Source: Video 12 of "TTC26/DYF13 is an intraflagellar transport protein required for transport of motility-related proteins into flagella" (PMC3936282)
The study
The authors ask what TTC26/DYF13 does in cilia and flagella, using mouse cells, zebrafish embryos and the single-celled green alga Chlamydomonas reinhardtii. Flagella are built and maintained by intraflagellar transport (IFT), in which multiprotein particles are carried by motor proteins along the flagellum.

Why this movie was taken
It is the mutant half of a pair; the matching control movie shows IFT27-GFP in a pf18 cell with normal DYF13. Here the living C. reinhardtii cell carries a dyf13 frame-shift mutation, in a pf18 dyf13 double-mutant strain made by crossing. The grey-white signal is GFP fused to IFT27, a component of IFT complex B, so it reports where this IFT protein is in the flagella. There is a single panel, labelled "dyf13" and "IFT27-GFP", imaged by TIRF microscopy at 20 frames per second for 25 s; playback is real time. No scale bar or clock is printed.

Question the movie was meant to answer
How does IFT27-GFP behave in flagella of a cell with the dyf13 mutation, for comparison with the control?

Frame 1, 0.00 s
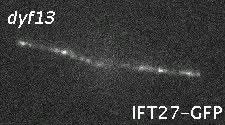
This Chlamydomonas cell lacks normal DYF13 but still loads IFT27-GFP into both flagella, so the IFT-B protein can enter without it. The two flagella lie flat on the glass, pointing in opposite directions from a dim gap between them. The cell body probably sits over this gap, with the flagellar bases lifted out of the thin layer that TIRF illuminates. The pf18 mutation, known to remove the central pair of microtubules, paralyses the flagella, so they hold still enough to image.

In normal flagella, IFT-A and IFT-B complexes assemble into trains near the base. Kinesin-2 carries them along the axonemal doublets to the tip, where they are remodelled, and cytoplasmic dynein returns them. The trains deliver tubulin and other axonemal proteins, and DYF13 is known to associate with IFT-B. The experiment asks whether the trains still form and run when DYF13 is defective, or whether they stall, slow or pile up.

At this instant IFT27 is clustered in discrete puncta of unequal brightness along both flagella, with fainter signal between them, as expected if it is packed into trains of varying size. Neither tip holds a dominant accumulation. One still cannot show whether the puncta are moving, or in which direction.

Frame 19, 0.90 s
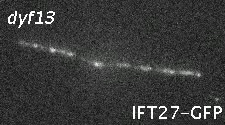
IFT is running in both directions in this mutant, so defective DYF13 has not stalled the trains outright. In the right flagellum, a bright IFT27-GFP punctum moves from mid-shaft toward the tip, covering roughly a tenth of the flagellum's visible length. That direction fits anterograde transport, presumably by kinesin-2.

In the left flagellum, a bright mid-shaft cluster barely advances until about 0.65 s. It then sends one punctum tipward at about a quarter of the visible length per second and leaves dimmer IFT27 where it was. A paused train restarting beside resident IFT27 would explain this, although trains overlapping and separating would look similar. Near the base, IFT27 gathers into a brighter punctum that edges outward, possibly a train entering.

IFT27 at the left tip fades because a punctum leaves it from about 0.6 s and runs baseward by about a ninth of the visible length in 0.3 s, faster than the outgoing trains. This is probably a train that has turned round and is now driven by cytoplasmic dynein. A second punctum starts baseward from just behind the right tip, which keeps a small punctum of its own. Without a scale bar, absolute speed cannot be judged.

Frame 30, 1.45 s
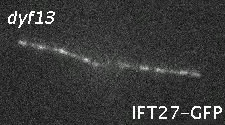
Anterograde IFT is now clear in the left flagellum, where several trains advance together. The bright IFT27 punctum near the base separates in two: one part runs outward by about an eighth to a seventh of the visible flagellum in half a second, while a dimmer part stays close to the base. This supports the earlier suggestion of a train entering, and the remainder may be the next train, although the split itself could also be two overlapping trains resolving.

Two puncta farther out move tipward at nearly the same rate, as expected of trains driven by the same motor, presumably kinesin-2. The left tip brightens as the more distal one reaches it, so IFT27 can travel to the tip despite the DYF13 defect.

In the right flagellum, the punctum that left the outer end runs baseward to about mid-shaft, covering nearly a third of the visible length in 0.55 s, about twice the outgoing pace. It keeps one straight course through the trains it meets, so this is a returning train, presumably driven by cytoplasmic dynein, and retrograde IFT also works in this dyf13 cell. The right tip signal persists without obvious build-up.

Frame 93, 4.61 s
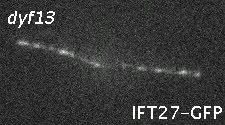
Trains keep cycling through the dyf13 flagella, and IFT27 keeps being renewed at the base. In the left flagellum, a train that had just left the basal region can be followed tipward across a little over half the visible length in about two and a half seconds. This matches the rate noted earlier, so that pace is sustained rather than a brief burst. The train brightens sharply midway, where IFT27 persists at one place throughout, so it is probably passing through a resident patch there.

Behind it, IFT27 repeatedly brightens at the base of the left flagellum, probably as successive trains gather and enter.

The right flagellum looks similar at the start and end, but its trains are not stalled. The returning train continues baseward to about 1.85 s. One outgoing train then crosses about a third of the visible length between 2.4 and 4.2 s at about three-quarters of the usual pace, and another covers about two-fifths between 3.05 and 4.5 s at the usual pace. The slower one comes to rest near mid-shaft.

Both tips fluctuate, the left ending somewhat brighter, so arrival may slightly exceed departure there.

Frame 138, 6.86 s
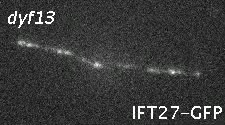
Anterograde IFT keeps its pace in the right flagellum as well: in the last three-quarters of a second an IFT27 punctum in its inner half advances steadily tipward by about a fifth of the visible length, close to the rate followed earlier on the left. Farther out, the brightest punctum hardly moves until about 5.5 s. A faster train then catches up with it, and the combined punctum creeps tipward at about two-fifths of the usual pace. A paused or slow train joined by another would explain this.

Return continues too. In the left flagellum a punctum runs baseward through the inner half from about 5.0 to 5.45 s, and another leaves the right tip at about 6.3 s and covers roughly a quarter of the visible length by 6.86 s. Both are nearly twice as fast as outgoing trains, as expected of dynein-driven transport. The right tip brightens as trains arrive before 6 s and dims as this one departs, which is turnover seen directly.

At the base of the left flagellum, IFT27 dims and then rebuilds over about a second into a compact, bright punctum that has not yet moved outward. This probably reflects one batch leaving and the next gathering, though returning IFT27 could contribute.

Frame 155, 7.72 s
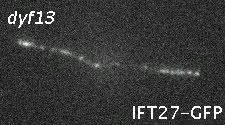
The base of the left flagellum now appears to release the IFT27 batch it had gathered. The compact basal punctum dims and stretches outward. A small train then resolves ahead of it and runs tipward at roughly the earlier anterograde pace, about a tenth of the visible length in 0.4 s, while some IFT27 stays at the base. This supports repeated train entry despite the DYF13 defect.

In the right flagellum, two trains advance together, the inner one at roughly half to two-thirds of that pace. The bright outer punctum, which had been creeping, spreads from about 7.3 s into a string of weaker puncta reaching the tip. It was therefore probably several overlapping trains rather than one stalled train, though a train breaking up would look similar. The inner half is left nearly empty, suggesting uneven train entry.

A faint punctum lagging behind may be returning by dynein, but it cannot be traced reliably. IFT27 brightens just behind the left tip, too briefly to call a build-up.

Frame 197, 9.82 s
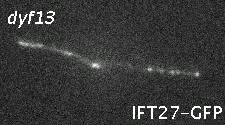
The train released from the base of the left flagellum now appears to run nearly to the tip, which strengthens the case that defective DYF13 does not block sustained anterograde IFT. Its IFT27 punctum advances in near-equal steps, covering about half the visible length in 2.1 s, and keeps pace as it brightens and broadens mid-shaft. That favours a moving train passing resident IFT27 over a stop there. Fainter puncta follow, probably successive trains, while a new basal batch appears by about 8 s and creeps only slightly outward for nearly two seconds, so it is being held.

Just behind the left tip, IFT27 stays concentrated for nearly the whole interval and only briefly dims near the end as this train approaches. Arrival therefore seems to exceed departure at this tip for now.

In the right flagellum, a new train enters the nearly empty inner half and moves tipward at about two-thirds of that pace. Farther out, a cluster hardly shifts from about 8.4 s, which fits paused IFT27. From about 9.1 s a fainter punctum leaves the outer end and seems to run baseward past this cluster to about mid-shaft, probably a dynein-driven return. The right tip keeps a compact punctum as the string behind it thins.

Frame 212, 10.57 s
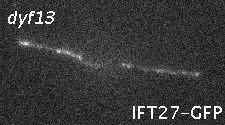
The left flagellum has now launched its large basal batch of IFT27. The basal punctum stretches, dims and becomes hard to isolate midway, but a train ends up about a fifth of the visible length farther out after 0.75 s. That matches the anterograde pace seen before, so it is probably one train. Only faint IFT27 remains at the base, so the pool is largely depleted rather than immediately replaced as it seemed to be earlier. Release in this dyf13 cell therefore looks pulsed.

Ahead of it, the mid-shaft cluster advances more slowly and unevenly, and the two are now joined by a bright streak. Trains bunching or crossing would explain this. IFT27 remains concentrated just behind the left tip.

In the right flagellum, a mid-shaft train slows and disperses into a faint streak while fresh IFT27 brightens near the base, probably a new entry. The right tip brightens, then dims as a punctum probably leaves the outer end from about 10.15 s and runs baseward by nearly a fifth of the visible length, at close to twice the outgoing pace. That would be a returning train, though it crosses an outgoing one and is not secure.

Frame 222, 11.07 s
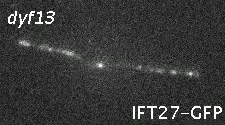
The left flagellum refills its base in a burst: IFT27 stays faint there until about 10.8 s, then concentrates within roughly 0.25 s into one of the brightest puncta in the cell. It has barely moved outward, so it is probably a batch held before departure. Delivery as a preassembled train coming into the TIRF layer seems likelier than slow accumulation, although returning IFT27 could contribute. The depletion noted earlier was therefore brief, and supply at the base does not look exhausted in this dyf13 cell.

Ahead of it, the joined mid-shaft streak resolves as its leading train advances tipward by about a tenth of the visible length. The trailing part becomes a compact cluster, consistent with bunched trains separating.

In the right flagellum, the basal IFT27 moves outward at close to the usual anterograde pace, confirming train entry. Trains farther out barely advance, perhaps pausing, while IFT27 brightens just behind the tip as a train approaches. The probable returning train reaches the cluster about two-thirds of the way out by 10.7 s and cannot be followed past it, so it may have stopped there or simply been lost among other trains.

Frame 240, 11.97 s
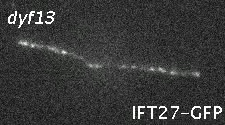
The left flagellum now begins to release its newly gathered basal batch, supporting a brief hold before departure. IFT27 stays compact until about 11.2 s, then dims, stretches outward and ends as two puncta. The leading one is only about a tenth of the visible length out, less than the usual pace would give, so this train may be starting late or unevenly rather than moving slowly.

Mid-shaft, one train leaves the bunched cluster from about 11.6 s and runs tipward near the usual rate, while a bright punctum behind it hardly moves. This is the same place where IFT27 has lingered since the start, so a resident or paused patch is likely. The train ahead covers about a fifth of the visible length and nears the tip, so a pause does not block the whole dyf13 flagellum.

In the right flagellum, the bright punctum behind the tip merges with it, apparently completing anterograde delivery, and another train crosses the inner half at the usual pace. Two faint puncta near the base probably mark new entries. No returning train stands out in this interval.

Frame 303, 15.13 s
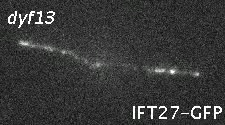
A returning train now runs clearly down the right flagellum, past IFT27 that is staying in one place. A punctum about two-thirds of the way out stays at nearly the same position, with IFT27 still detectable there between its brightest moments. It flares at about 13.0 s as an outgoing train passes through it, and again now as the returning train reaches it. That train leaves the tip region at about 14.3 s and covers nearly a third of the visible length in 0.75 s, much faster than the outgoing trains, so dynein presumably drives it.

Behind the site, one train creeps tipward at about a third of the usual pace from 12.5 s. A second, entering at about 13 s and moving at the usual pace, catches up with it by 14.9 s. Their overlap makes the bright bunch near mid-shaft, leaving the base nearly empty.

In the left flagellum, the delayed batch sends a train about a seventh of the visible length outward by 12.5 s, and it keeps that normal pace to beyond mid-shaft. The train that had left the mid-shaft cluster stops about two-thirds of the way out from 12.3 to 13.8 s, a pause that others pass. A fresh basal batch is compact at 13.5 s and dispersed by 14.1 s. The left tip stays bright throughout, still holding IFT27.

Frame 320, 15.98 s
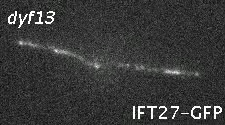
Retrograde IFT is unmistakable in the right flagellum of this dyf13 cell. The very bright punctum two-thirds of the way out breaks up as the returning train leaves it. The train meets the bunched outgoing trains at about 15.35 s and continues baseward, ending in the inner part of the flagellum. It covers about two-fifths of the visible length in this interval, nearly twice the outgoing pace. A second returning train leaves the tip region at about 15.3 s, moves more slowly, and is approaching the same site at the end. Cytoplasmic dynein presumably drives both.

The slow outgoing train also closes on that site, at about two-fifths of the usual pace. The bright streak centred there at the end is therefore made by trains converging from both directions on IFT27 that was already resident.

In the left flagellum, another basal batch becomes compact by 15.4 s and is still largely held at the end. A mid-shaft train advances about a tenth of the visible length from 15.53 s, the usual anterograde pace, and crosses a punctum shifting baseward. At about 15.5 s the left tip loses, within roughly a quarter of a second, the IFT27 that had been concentrated just behind it, so that store was reversible.

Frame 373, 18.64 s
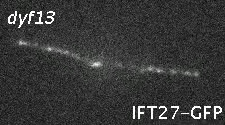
The left flagellum completes another delivery cycle, so IFT in this dyf13 cell remains pulsed but sustained. The leading mid-shaft train advances by about a quarter of the visible length in 0.9 s, the usual anterograde pace, and the tip brightens at about 17.3 s, as expected if it arrives there. The tip then dims as a punctum leaves it from about 17.7 s and runs baseward by about a third of the visible length in 0.7 s, nearly twice the outgoing pace, so return by dynein follows arrival. An earlier returning punctum continues through the inner half until about 16.4 s and probably reaches the base by 17 s.

The basal batch stays put until about 16.4 s, then disperses. A broad train next appears in the inner half, probably part of that batch, and covers about a third of the length by the end at the same average pace. A replacement batch builds at the base by 18.2 s and is still held.

In the right flagellum, the slow outgoing train and the second returning train meet about two-thirds of the way out by 16.3 s. IFT27 then stays bright at that spot, dimming only partly after 17.5 s, so at least one of them probably stopped there. Part of the returning IFT27 may continue baseward. Other trains keep entering behind the site.

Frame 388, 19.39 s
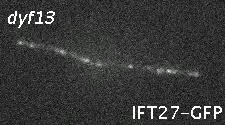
The left flagellum shows outgoing and returning trains together. Basal IFT27 stays compact until about 18.9 s, then dims and stretches outward by 19.0 s, while the train ahead in the outer half advances by about a fifth of the visible length, at the usual anterograde pace. Pulsed release and steady transport therefore continue in this dyf13 cell.

Between these, a punctum in the inner half runs baseward from about 18.9 s and covers a little under a fifth of the visible length in 0.45 s, about one and a half times the outgoing pace. It stays a single punctum in frame after frame, so this is a clear returning train, presumably driven by dynein. By the end it overlaps the place the departing batch should have reached, so the two are probably crossing.

In the right flagellum, a train near the base moves outward at about two-thirds of the usual pace, becoming compact. Two clusters farther out hold nearly the same positions, as paused trains or resident IFT27 would. A punctum just behind the tip appears to join it early on, without lasting build-up.

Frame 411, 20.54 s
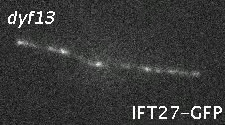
The left flagellum gathers yet another basal batch of IFT27 while the train ahead runs outward, so the load, hold and release cycle continues in this dyf13 cell. The returning train nears the base at about 19.5 s, just as IFT27 brightens there, so it probably helps refill the pool. In Chlamydomonas, IFT-B proteins from retrograde trains are known to re-enter the basal pool and be partly reused (PMC5451262). The batch ends as a compact punctum that has not departed. The outgoing inner train emerges from the crossing, joins a mid-shaft cluster, and its bright punctum at the end lies where the usual anterograde pace would put it. The punctum behind the tip appears to join it, probably another delivery.

In the right flagellum, one train covers about a fifth of the visible length in 1.15 s, again about two-thirds of the usual pace, so anterograde speed varies between trains. A fainter train enters behind it from about 20.1 s.

Farther out, IFT27 persists near two fixed positions, at mid-shaft and two-thirds of the way out, flickering in brightness. Trains pass these sites without clearing them, which favours paused or resident IFT27 over chance crossings.

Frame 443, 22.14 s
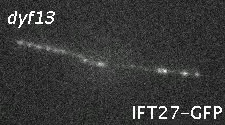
IFT27 held two-thirds of the way out in the right flagellum of this dyf13 cell is now released. It stays at that spot until about 21.4 s, then moves tipward, slowly at first, and ends as a bright punctum not far behind the tip. The hold is therefore reversible, as expected of a paused train that restarts. In Chlamydomonas, trains are known to pause when their membrane cargo adheres to the glass (PMC3679542), which is one possible cause.

Behind it, the train that entered at about 20.1 s is followed clearly for some two-fifths of the visible length in 1.6 s, the usual anterograde pace, and ends as a broad, bright punctum. The slower train ahead of it decelerates further and merges near 21.3 s with the fixed cluster at mid-shaft, where it is overtaken.

The left flagellum holds its basal batch until about 21.3 s, then the batch dims and stretches. By the end, a small train is about a sixth of the length out and a compact basal punctum is back. A returning train leaves the tip region at about 20.6 s and covers more than a third of the length by 21.5 s, meeting outgoing trains on the way. The mid-shaft flash at 21.6 s is where it arrives. Neither tip builds up.

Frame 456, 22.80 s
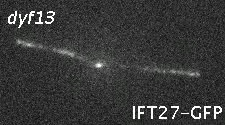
The left flagellum of this dyf13 cell probably carries another returning train. A mid-shaft IFT27 punctum seems to shift baseward from about 22.34 s, covering nearly a fifth of the visible length in under half a second, faster than the outgoing trains. Retrograde IFT27-GFP trains are known to outpace anterograde ones in Chlamydomonas (PMC5662288), so the speed fits. This one is fainter than the returns seen earlier, and an outgoing train may overlap it at about 22.6 s.

Meanwhile the small train noted earlier moves tipward by about a sixth of the length at the usual pace. The two converge into one elongated streak, as expected if they meet. Behind them, the base loads a new batch: IFT27 concentrates there from about 22.5 s and barely moves outward.

In the right flagellum, the broad punctum separates into a train that continues outward at near the usual pace and a slower part left just beyond mid-shaft, so the running train has passed the cluster it had overlapped. The train ahead, recently released from its hold, slowly closes on the tip, which does not build up.

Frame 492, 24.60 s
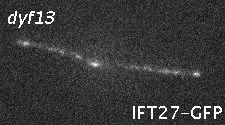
The left flagellum completes one more load, release and reload cycle, so IFT continues almost to the end of this dyf13 recording. The basal batch stretches by 23.10 s and dims by 23.70 s as IFT27 spreads along the inner half, probably several small trains leaving. By 24.30 s the base is bright again, while two puncta ahead advance tipward by roughly a tenth of the visible length or less in 0.3 s, near the usual pace.

The mid-shaft streak sharpens into one punctum at 23.40 s, then spreads as the outgoing train moves on more slowly. The faint returning punctum suggested there earlier cannot be followed into the base.

In the right flagellum, the train that had passed the mid-shaft cluster runs on and nears the tip by about 23.7 s. Another follows at about two-fifths of the usual pace, and a new one enters behind. From about 24.4 s a punctum leaves the outer part and heads baseward at nearly twice the usual outgoing pace, probably another dynein-driven return. The tip brightens, dims and brightens again, consistent with deliveries and turnover.

Defective DYF13 therefore leaves IFT27-bearing trains moving both ways. The label does not report cargo, so loss of particular cargoes remains possible, and subtle changes in speed or frequency need the control.

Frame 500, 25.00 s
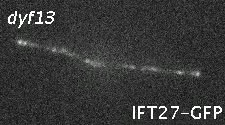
The left flagellum ends the recording by releasing its last basal batch of IFT27, so the load, hold and release cycle is still running in this dyf13 cell. IFT27 stays compact at the base until about 24.65 s, then dims and stretches outward. A small punctum resolves at its front, about a tenth of the visible length from where the batch sat, and some IFT27 stays behind. A train ahead advances by a similar amount in 0.4 s, matching the usual anterograde pace, while the punctum between them fades too much to follow. IFT27 just behind the left tip spreads into the tip, probably a delivery.

In the right flagellum, a train probably enters the inner half while those farther out barely advance. The returning punctum continues baseward to about mid-shaft by 24.85 s, faster than any outgoing train. The tip does not build up.

DYF13 is therefore not needed for sustained movement of IFT27 toward the tip here, nor for its return. Cargo loading remains untested by this label.

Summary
In Chlamydomonas flagella, IFT trains are known to carry building material to the tip using kinesin-2 and to return using dynein. In this dyf13 cell, both paralysed flagella contain IFT27-GFP, and trains run in both directions throughout the 25 s. The usual outward pace is about a quarter of the visible length per second; several right-flagellum trains run at about two-thirds of that. Returning trains are fainter and mostly faster, at about two-fifths to a half of the length per second. The clearest returns are in the right flagellum at 0.75–1.85 and 14.3–16.3 s, and in the left at 17.7–18.4 and 18.95–19.5 s. The 14.3 s train can be followed from near the tip almost to the base.

The left base repeatedly gathers IFT27 into a compact batch, holds it briefly, then disperses it outward, for example around 7.0, 9.9, 11.2, 16.4, 18.9, 21.3 and 24.7 s. Some IFT27 also stays at fixed places along the shaft: midway in the left flagellum until about 12.5 s, and midway and two-thirds of the way out in the right. The right outer patch brightens at 16.3 s, as trains arrive from both directions, and moves off toward the tip at 21.4 s. The left tip holds extra IFT27 from about 7.5 to 15.5 s, then loses it quickly; the right tip only fluctuates.

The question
The movie shows IFT27-GFP entering both flagella, moving to the tip and returning, so defective DYF13 abolishes neither anterograde nor retrograde IFT. In the matching control movie, IFT27-GFP also runs both ways, with fixed patches along the shaft. Its outward trains move at about the same speed if the two movies share a scale, which neither prints. Returning trains outpace outgoing ones here by about 1.7-fold; published IFT27-GFP speeds are 2.1 and 3.0 µm/s, about 1.4-fold (PMC5662288). One cell per strain cannot exclude modest changes in speed, frequency or train size. IFT27 does not report cargo, so the movie cannot show whether DYF13 is needed to carry particular proteins.

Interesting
1. Left-flagellum loading looks pulsed, and one batch waits nearly two seconds (8.0–9.9 s) before leaving at full speed. Trains in Chlamydomonas are known to queue at the base for consecutive release (PMC5451262), which fits. Confidence is moderate, since the edge of the TIRF layer could shape the basal signal. Bleaching the base and measuring release intervals in both strains would test this.

2. IFT27 is held two-thirds of the way out in the right flagellum from about 16.3 to 21.4 s, then released. Trains are known to pause when their membrane glycoprotein cargo adheres to the glass (PMC3679542). Confidence in the pause is good, but in adhesion as its cause low. The control has similar fixed patches, so this need not reflect DYF13. A membrane-adhesion marker would test the cause.

3. IFT27 builds up behind the left tip for about eight seconds and then drops within about a quarter of a second. Trains are known to split and mix at the tip before new retrograde trains leave (PMC5662288), so a temporary excess of arrival is plausible. Confidence is low, because the tip could also shift within the TIRF layer. Bleaching the tip and counting departures would separate these.

